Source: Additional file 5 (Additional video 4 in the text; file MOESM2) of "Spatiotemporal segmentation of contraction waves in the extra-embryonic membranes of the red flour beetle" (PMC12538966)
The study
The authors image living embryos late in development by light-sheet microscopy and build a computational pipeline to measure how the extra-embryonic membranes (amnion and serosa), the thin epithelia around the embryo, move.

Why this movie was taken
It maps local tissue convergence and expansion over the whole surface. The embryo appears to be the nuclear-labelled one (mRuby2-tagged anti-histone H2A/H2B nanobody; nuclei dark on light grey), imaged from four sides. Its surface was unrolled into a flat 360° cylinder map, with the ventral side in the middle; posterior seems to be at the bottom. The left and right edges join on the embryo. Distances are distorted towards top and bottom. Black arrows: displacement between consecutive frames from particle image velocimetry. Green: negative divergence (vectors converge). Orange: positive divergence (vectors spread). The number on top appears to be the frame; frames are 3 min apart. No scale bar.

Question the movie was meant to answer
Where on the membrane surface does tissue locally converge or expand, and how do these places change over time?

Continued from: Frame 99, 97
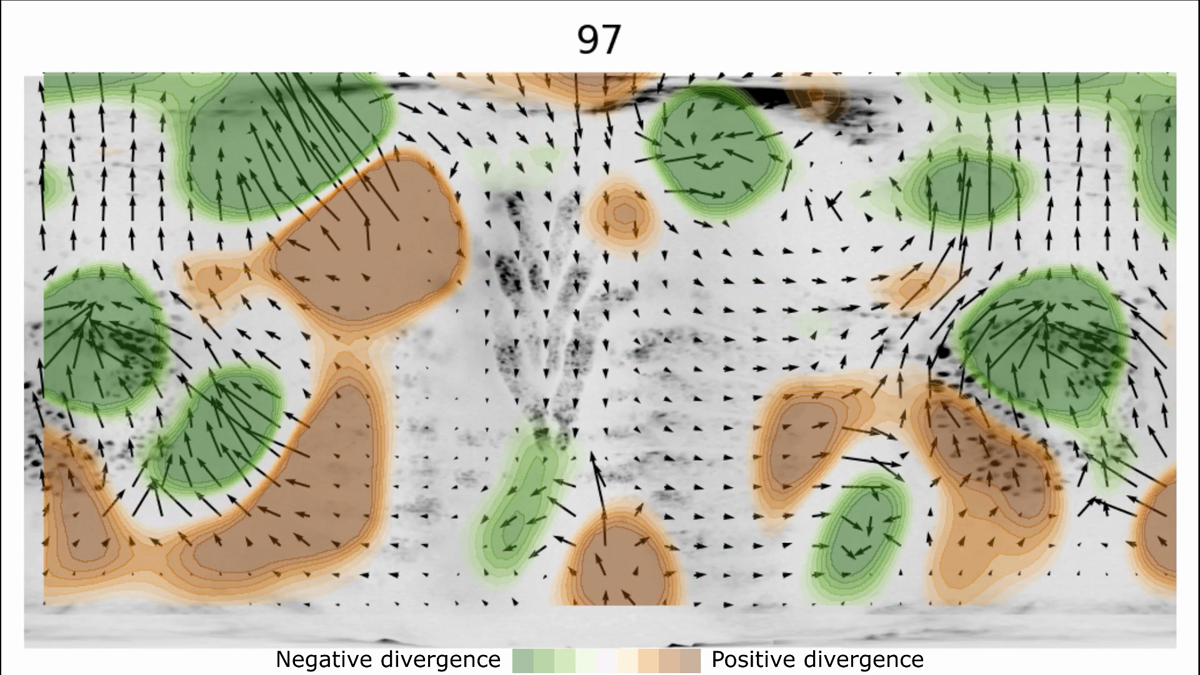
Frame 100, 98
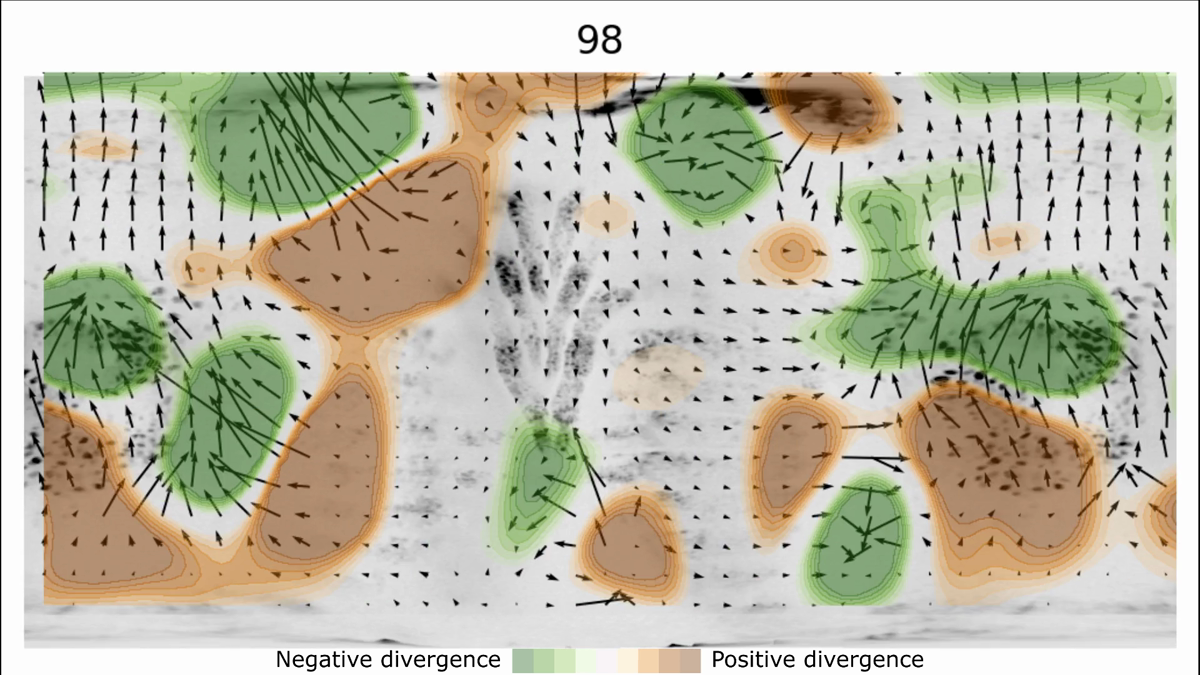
The dorsal serosal mass is still drawing tissue in, and over these 3 minutes the pull has widened again. The main converging patch now extends down one flank, where its outlying dark nuclei sit, and the smaller patch on the opposite posterior flank has grown. The easing I described at 97 was therefore at most a brief lull; pulsatile actomyosin contraction could produce it.

The mass itself shifts little. Its dark nuclei stay tightly clustered, while the looser nuclei behind them lie in an enlarged spreading zone. Vectors shorten sharply toward the rear of that zone, so the forward membrane is probably being hauled in faster than the rear can follow. That supports the earlier stretching idea, although membrane sinking from or rising into the mapped surface could also alter the values.

The leg-like processes stay nearly still, so embryo movement is unlikely to drive this. Dark tissue near the anterior pole changes shape, but map distortion prevents a firm reading.

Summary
The serosa, a thin epithelium, covers the embryo with the amnion beneath it ventrally. It behaved first like an elastic sheet, then like a contracting one. Until about clock 23, small patches converged and spread alternately while nuclei kept their arrangement. Larger surges toward the ventral and posterior sides followed near 25, 42, 53 and 64, each recoiling. From about 68 the wrapped front of the embryo also drew back inside the eggshell, about 37 µm by 81. The anterior map emptied, but side-view projections of this embryo still show membrane nuclei over the head. Surges recurred at 73–75 and from 80. Rupture came at about 82: head appendages emerged on the anterior ventral side, the head sprang forward, and the serosa left the head within two or three intervals. Its anterior dorsal edge then retreated about 13 µm per interval until 91. From 92 the rear of the sheet snapped forward, and by 98 serosal nuclei were packed into a dorsal mass, probably the dorsal organ known from other work, leaving the legs uncovered. Actomyosin contraction is the likely driver, but only nuclei were labelled. The legs moved little during surges 1–4, so embryo movement is a poor explanation for those; yolk movement remains possible.

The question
The movie answers this partly. Early convergence and expansion are local and reversible, mainly dorsal and on the posterior flanks (1). During surges the flanks stretch while the posterior end and posterior ventral side converge (53), and recoil reverses this. At 74 anterior dorsal tissue converges too, with the posterior belt, as the wrapped front end draws back. After rupture, convergence fills most of the posterior half (85), and by 98 it centres on the dorsal mass and smaller patches. The early sequence is clear. After about 67, local values are uncertain: anterior vectors first cross space vacated inside the shell, and from 82 spreading may record membrane and embryo separating, not expansion of an epithelium. Polar distortion adds to this. This is one embryo.

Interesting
1. Six surges precede or lead into rupture, starting about 51, 30, 33, 27 and 21 minutes apart, so they tend to become more frequent. Repeated loading might weaken the membrane until it tears, or the surges may simply reflect a contraction programme in serosa or yolk. Recurrence is well supported; the trend rests on one embryo, and the cause is unknown. Image myosin in the serosa with a yolk marker, then inhibit serosal myosin, in several embryos.

2. In all six surges the same flank leads, and the other reaches its fastest flow about one 3-minute interval later; in the five that recoil it also reverses later (51, 55, 66). Contraction may spread across the sheet from one side. A roll is less likely to explain surges 1–4, because the legs barely shift. I am fairly sure of the order, not its origin. Use faster imaging with separate membrane and embryo labels, and laser cuts to test whether tension carries the delay.

3. The wrapped front end is pushed or drawn back before rupture, and the legs then move forward about 30 µm between 83 and 91 before drifting partly back from 92. The membrane may compress the embryo, which recoils when freed, or embryonic muscles may help it slip out. The movements are well supported, the cause is not. Cut the membrane early and compare normal and paralysed embryos.

